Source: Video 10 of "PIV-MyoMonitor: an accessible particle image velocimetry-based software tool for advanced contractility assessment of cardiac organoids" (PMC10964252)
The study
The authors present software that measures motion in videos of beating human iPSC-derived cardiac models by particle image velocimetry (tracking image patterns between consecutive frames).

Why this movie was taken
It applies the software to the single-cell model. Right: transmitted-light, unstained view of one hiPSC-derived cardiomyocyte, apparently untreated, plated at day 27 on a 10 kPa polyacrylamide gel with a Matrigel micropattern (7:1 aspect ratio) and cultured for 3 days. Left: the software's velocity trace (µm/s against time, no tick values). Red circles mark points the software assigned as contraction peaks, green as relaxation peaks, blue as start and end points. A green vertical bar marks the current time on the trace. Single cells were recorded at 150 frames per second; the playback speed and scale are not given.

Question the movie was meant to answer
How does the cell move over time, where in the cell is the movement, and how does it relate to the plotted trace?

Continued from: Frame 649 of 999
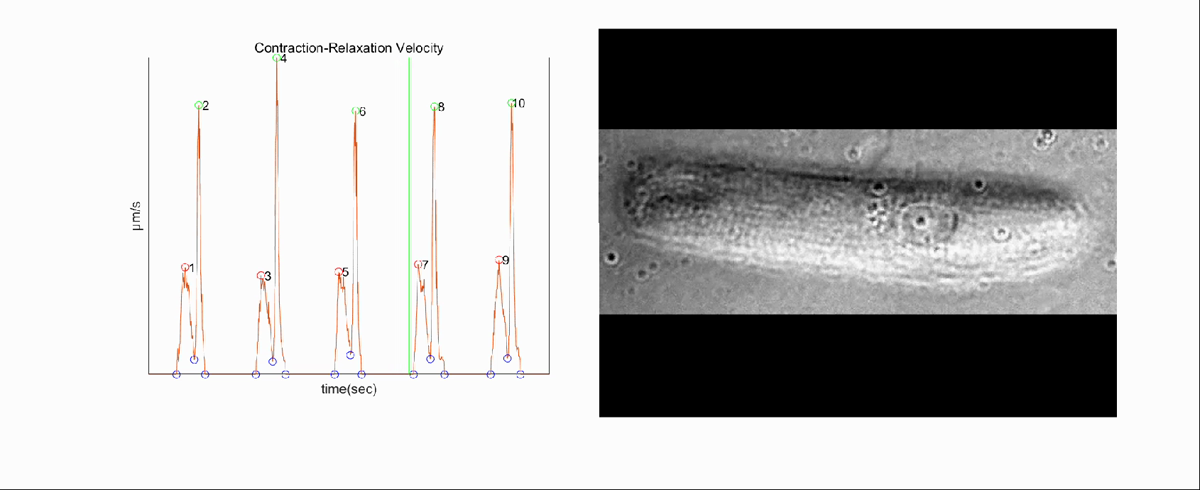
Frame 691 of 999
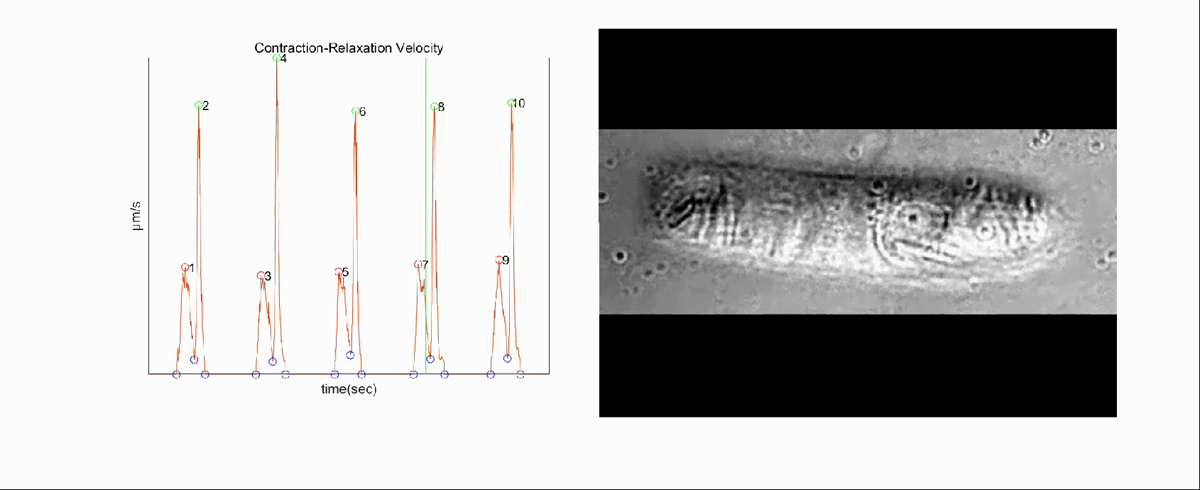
The cardiomyocyte leaves diastole and contracts for the fourth time, ending about 11% shorter than at rest. It stays still for some 14 frames, just past the software's start point. The round body beyond the nucleus then edges inward, covers roughly two-thirds of its travel so far in the next 14 frames, and slows. That fastest stretch brackets peak 7, again making the peak maximum shortening speed, not minimum length.

Both ends and the round body begin moving within about two frames of each other, while the stretch between the granules and the nucleus leads them by a few frames, as in the earlier beats. Activation is therefore near-simultaneous along the cell, with a small, repeatable head start at mid-cell.

Folds reappear at the same places beside the nucleus and at the far end by peak 7, and transverse ridges spread while shortening slows, as cross-bridges probably work against growing load. The granules stay nearly fixed, and the particle beyond the far end is drawn inward again, consistent with gel traction. Recoil has not begun; the time bar is still above the valley.

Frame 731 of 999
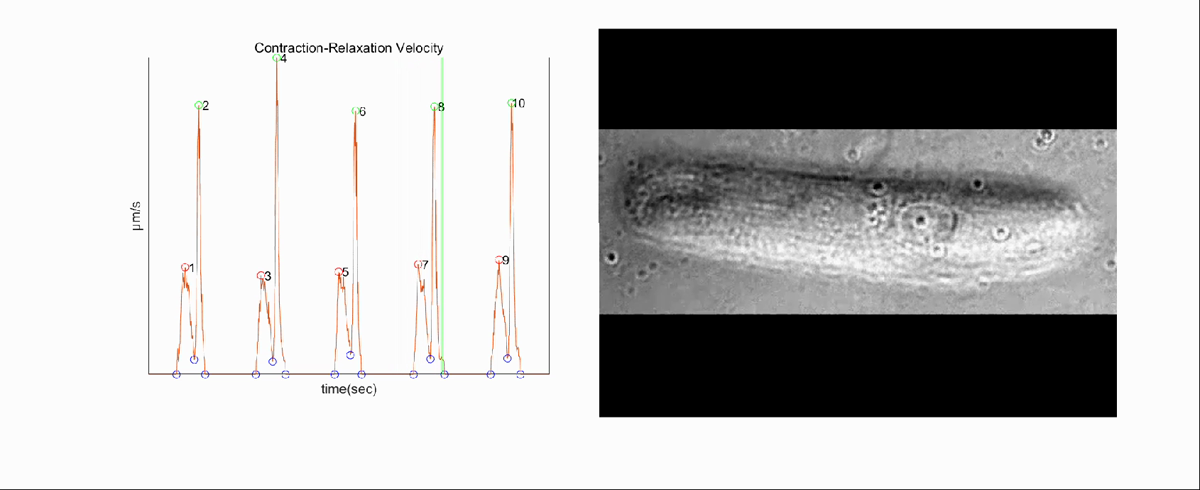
The cardiomyocyte finishes its fourth systole and recoils almost to resting length. For about 12 frames it still shortens slowly, from 11% to 13%, with length near its minimum for the last few of these and the first few after, so cross-bridge force roughly balances elastic load through the valley. Release then starts between the granules and the nucleus, and the tips follow a few frames later: the round body makes about a third of its return in some seven frames, nearly half in the following six, across peak 8, and the small remainder by now.

Just after peak 8, ridges near the nuclear-side tip have largely vanished while coarse texture persists a little longer at the far end, yet the two tips travel outward in step, reaching each stage of their return at almost the same time. The texture difference therefore probably reflects local thickness or focus, not slower sarcomere release at the far end. The particle beyond the far end returns outward, again consistent with gel recoil.

The time bar is just short of the end point, with the cell within about 0.3% of resting length; the last movement is tiny, with no visible overshoot.

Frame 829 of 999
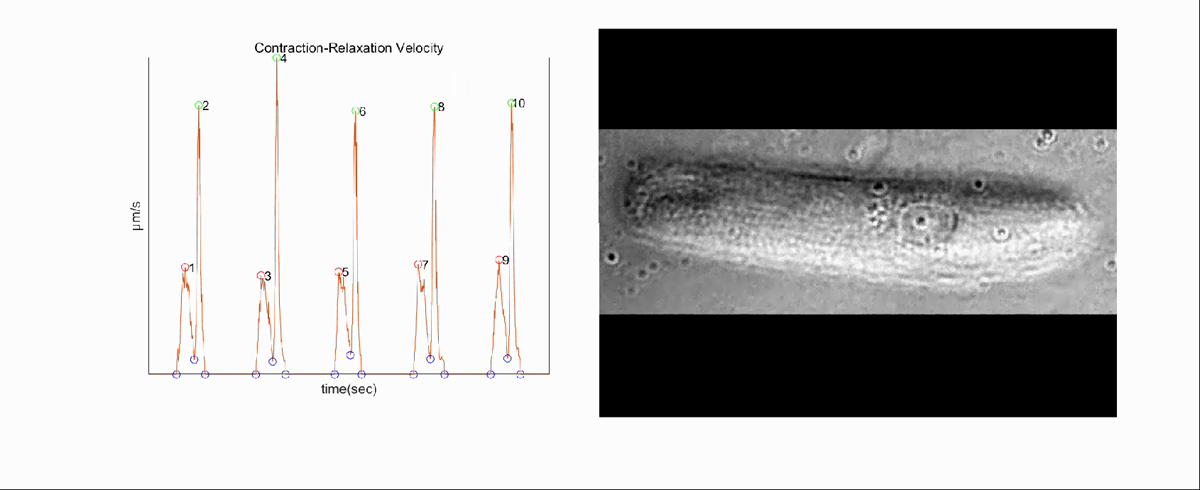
The cardiomyocyte settles out of its fourth recoil and spends the rest of this interval in diastole. The folds beside the nucleus have already gone, and only the nuclear-side tip still edges outward, by less than 0.3% of cell length, over the first few tens of frames. From then on the nucleus, its neighbouring granules, the round body beyond it and both ends hold still, so resting length has returned after a fourth beat without residual shortening.

With motion gone, the cell shows a fine, regular texture in rows along the long axis. It repeats about every fiftieth of the cell's length, several periods in a row. In hiPSC cardiomyocytes on patterned gels, resting sarcomeres are about 1.8 µm long (PMC13574337), so sarcomeres of that size would make the cell roughly 90 µm long. That is a plausible length, and the texture is probably aligned sarcomeres, though without a scale or stain this is not proven.

The trace is flat here. The time bar is not visible in the current frame, but its earlier pace places it about two dozen frames before the fifth start point, keeping the rhythm near 195 frames. The cell shows no early movement. Calcium reuptake and ion channel recovery are probably finishing, unseen, before the next action potential.

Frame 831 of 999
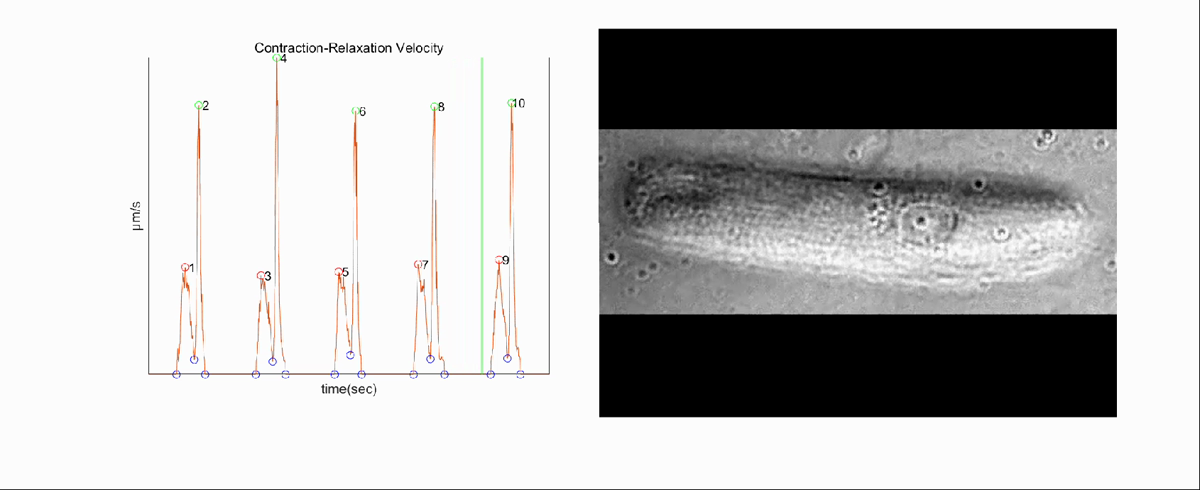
The cardiomyocyte remains in diastole: over these two frames (about 13 ms if movie and camera frames match), the nucleus, its neighbouring granules, the round body beyond it and both ends stay in place, and no folds or transverse ridges appear. The time bar is visible again, on the flat trace about 20 frames before the fifth start point, which confirms my earlier estimate of the cell's position in its cycle.

The stillness shows that the sarcomeres are not yet producing detectable shortening. It does not show that the membrane is electrically quiet: a slow diastolic depolarisation could be under way if the cell is pacing itself, and would be invisible here. In cardiomyocytes generally, the delay from action potential to shortening is only some tens of milliseconds or less, so with roughly 130 ms left before the marked start, the next action potential has probably not fired yet.

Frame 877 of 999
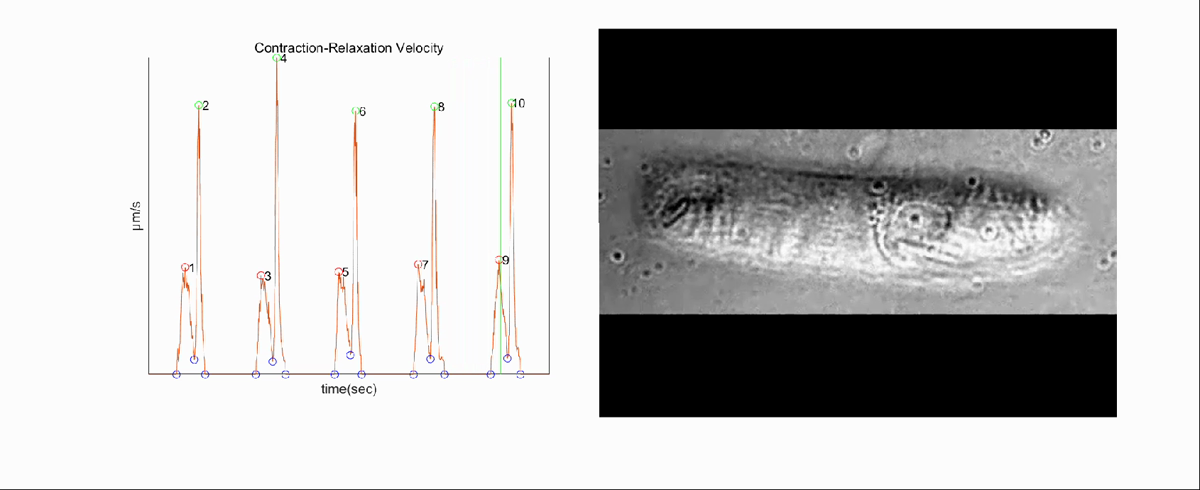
The cardiomyocyte ends its diastole and contracts for the fifth time, caught while still shortening. It stays at resting length through the fifth start point, keeping the rhythm near 195 frames, and shows no clear movement about eight frames later, though the trace is already rising. As in the second beat, the marked start may precede visible motion because of smoothing or detection rules, or because early shortening is too small to see.

The round body beyond the nucleus then travels inward at an almost constant rate for some 15 frames (about 0.1 s if movie and camera frames match), about twice as far as the nucleus, while the granules stay nearly fixed. Peak 9 falls within this fast stretch, again marking maximum shortening speed.

Folds beside the nucleus and at the far end appear first, and ridges toward the nuclear-side tip then sharpen, probably as compression grows. Particles beyond both ends are drawn inward, consistent with gel traction. Calcium-activated cross-bridges are probably still outpacing the rising elastic load.

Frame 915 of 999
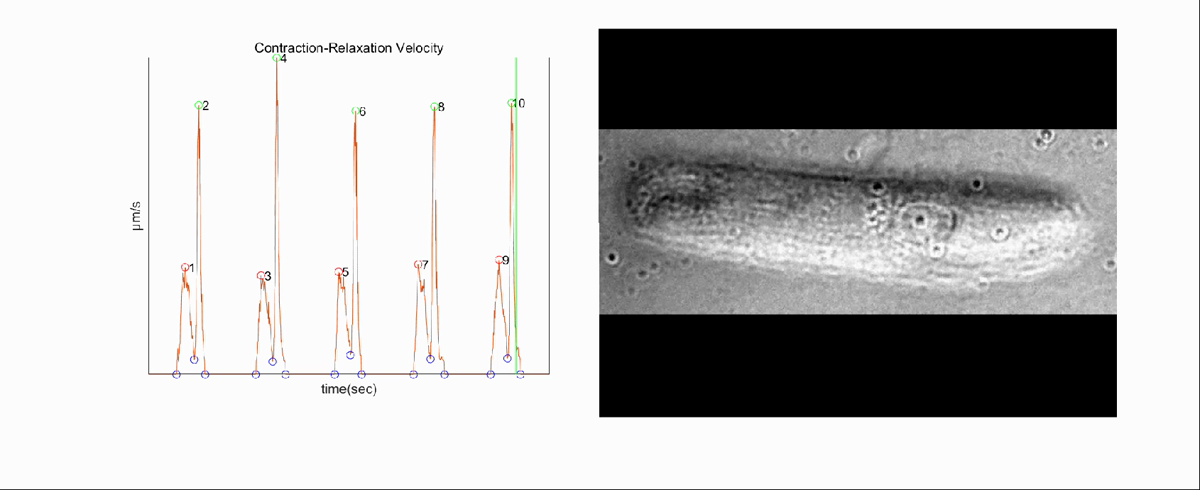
The cardiomyocyte completes its fifth shortening, holds it, then releases almost to resting length. For about 18 frames it continues to shorten at a falling rate, from about 8% to 13%, and the round body beyond the nucleus makes over a third of its total inward travel in this time, so peak 9 again marks maximum speed. Through the valley its position barely changes for about nine frames while the transverse ridges are sharpest at both ends; cross-bridges probably balance the elastic load.

Release begins gently near the nucleus, and the tips follow a few frames later. The round body has made about two-fifths of its return when the time bar reaches peak 10, is moving fastest around then, and covers most of the rest in the next eight frames (about 50 ms if movie and camera frames match). Such acceleration fits the yielding of overloaded sarcomeres suggested earlier. The nucleus moves about half as far and the granules stay nearly fixed.

The folds beside the nucleus are nearly gone and the cell is within 1% of resting length. Slight coarse texture remains at the far end, but that end has returned at least as fully as the nuclear-side tip, so slower release there is unlikely. The particle beyond the far end has moved back outward, consistent with gel recoil.

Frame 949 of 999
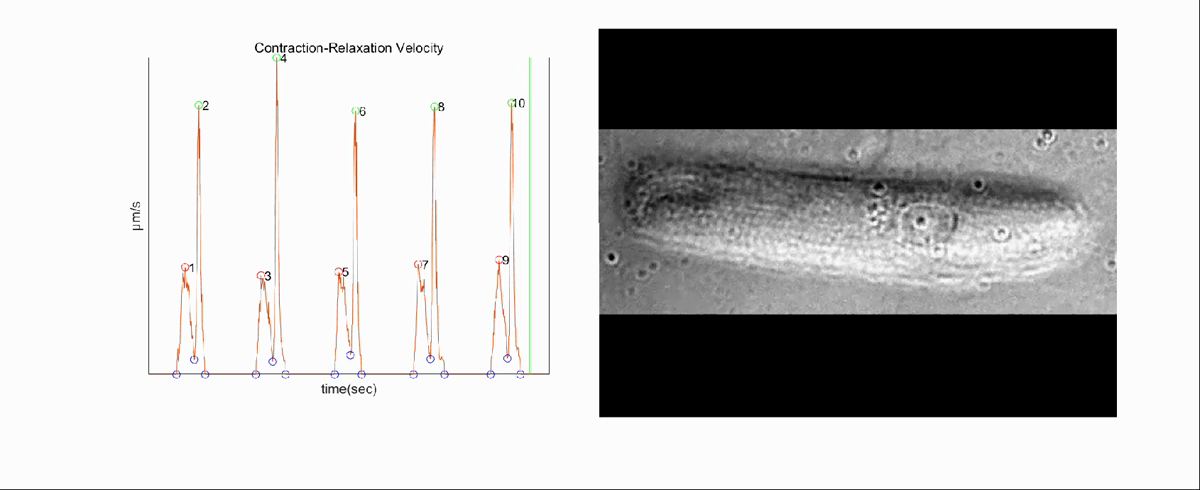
The cardiomyocyte finishes its fifth recoil and returns to diastole. In the first dozen frames both tips and the round body beyond the nucleus make their last outward step, under 1% of cell length, and the nucleus's oval outline clears. The far end's coarse texture also softens, and the fine rows along mid-cell stand out again, as after the fourth beat. From about the software's end point onward, the nucleus, granules, round body and both ends hold still on the flat trace.

This resting state has now returned after all five beats, with no visible residual shortening. Cross-bridges have probably largely detached, while SERCA and sodium-calcium exchange keep cytosolic calcium low. The fifth beat lasts about 0.5 s between its marked start and end if movie and camera frames match, leaving over half the cycle for recovery. At the established rhythm, the next beat would start only after the recording ends.

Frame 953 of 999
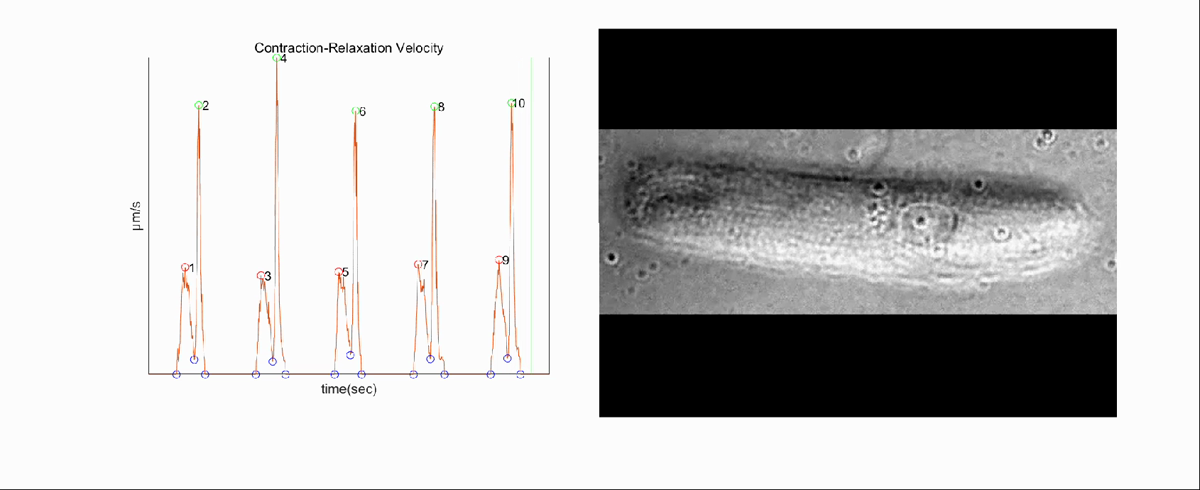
The cardiomyocyte remains in diastole: over these four frames (about 27 ms if movie and camera frames match), the nucleus, its neighbouring granules, the round body beyond it and both ends keep their positions, and the time bar advances along the flat trace after the fifth beat. The particles beside the cell are also still, so there is no sign of changing traction on the gel.

The curved lines at the far end look slightly softer, but nothing there is displaced, so this is probably image compression rather than late relaxation. The fine rows at mid-cell also stay in place, as expected if few cross-bridges are cycling and tension is low and steady. Calcium reuptake and ion channel recovery probably continue, but neither can be seen without a dye.

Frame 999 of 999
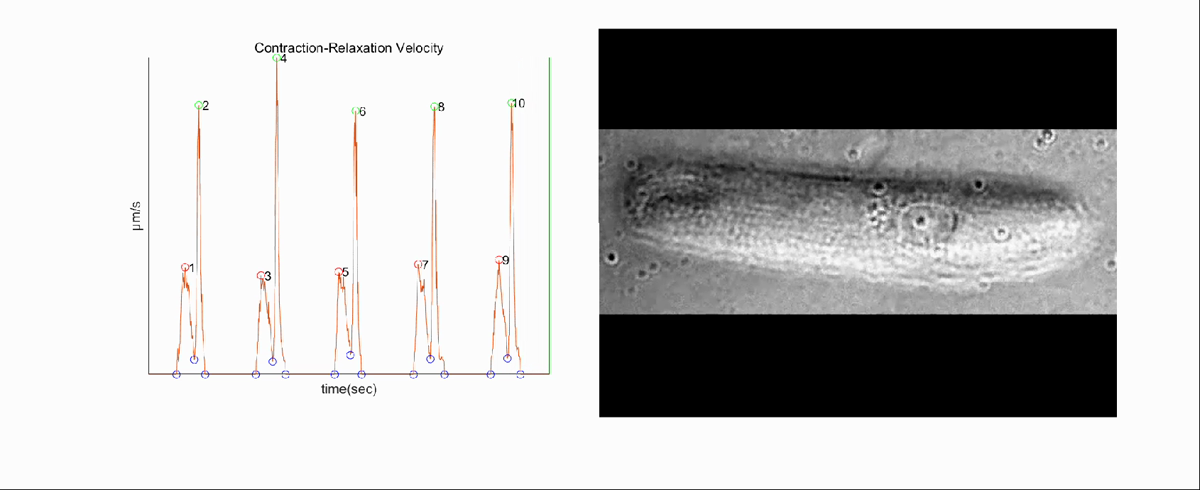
The cardiomyocyte stays in diastole to the end of the recording: over these 46 frames (about 0.3 s if movie and camera frames match), the nucleus, its neighbouring granules, the round body beyond it and the nuclear-side tip hold their places while the time bar runs along the flat trace to its end. No sixth beat begins, as expected, since the 195-frame rhythm would put the next start roughly 50 frames later. Calcium reuptake and ion channel recovery are probably still under way, unseen.

Across five beats, the cell shortened by pulling both ends toward a nearly still region near the granules, held briefly, then recoiled faster than it had shortened. The paired peaks therefore report shortening and re-lengthening speed, and the valley reports peak shortening, not rest. The faster recoil probably reflects rapid sarcomere yielding plus elastic energy stored in cell and gel, but without force or calcium measurements their shares remain unknown.

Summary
This cardiomyocyte beats by shortening sarcomeres along its length against adhesions and gel; calcium release presumably triggers this and calcium removal ends it, though neither was visible. Times assume one movie frame per 150-per-second camera frame (about 6.7 s in total).

The cell rested until about frame 79 (0.5 s), then shortened five times, beginning near frames 80, 275, 470, 665 and 860, some 4 to 10 frames after the marked starts. Spacing was about 1.3 s, or 46 beats per minute; spontaneous firing and pacing cannot be separated. Each marked beat lasted roughly 0.5 s. Both ends moved inward together, shortening the cell by 13% in every beat. Most shortening took about 0.17 s, length stayed near minimum for about 0.06 s, and most recoil took about 0.08 s.

Resting shape returned after every beat, so there was no visible contracture or slipping. A particle just beyond the far end moved about a third as far as the tip and returned, suggesting elastic pull on the gel. The cell was at rest at frame 999.

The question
The movie answers this clearly for timing, direction and location. Each beat moves inward, nearly stops, then moves outward. Motion is smallest at the granules near mid-length, greater at the nucleus, about twice that in the round body nearer the tip, and greatest at both ends (frames 77–103, 265–297, 831–877). The velocity map in the study's Video 9, which keeps the same timing, agrees: two fast ends and a nearly still middle. The first peak is fastest shortening, the valley minimum length and the second peak fastest recoil (frames 479–521, 691–731, 877–915). Flat trace is rest (frames 1, 265, 831, 999). Absolute speed remains uncertain, because the trace has no tick values and this movie no scale.

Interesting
1. Recoil is faster than shortening: about twice as fast when the cell's two ends are followed, but 2.4 to 3.2 times in the trace. Peak 4 stands out in the trace although the ends recoil as in other beats, so part of the trace's ratio is probably a tracking effect of vanishing ridges. Rapid sarcomere yielding, seen in isolated myofibrils (PMC7932984), and stored elastic energy could explain the rest. I am confident of the difference, not the cause. Test it with sarcomere and calcium reporters, traction force microscopy and gels of different stiffness.

2. Folds form beside the nucleus at the same sites each beat and vanish at rest. The nucleus may act as a stiff inclusion that bends myofibrils and carries cyclic load. I am fairly sure of the recurrence, less of the mechanism. Test it with actinin and nuclear-envelope reporters in three-dimensional imaging, and by disrupting nucleus–cytoskeleton links.

3. The middle of the cell, between the granules and the nucleus, begins to shorten and begins to release a few frames (very roughly 15–40 ms) before the outer parts in all five beats, while the two ends stay in step. Earlier calcium rise and fall near the nucleus, or different loading there, could explain this. I am fairly confident of the order, not of the cause. Test it with fast calcium imaging and per-sarcomere tracking along the cell.

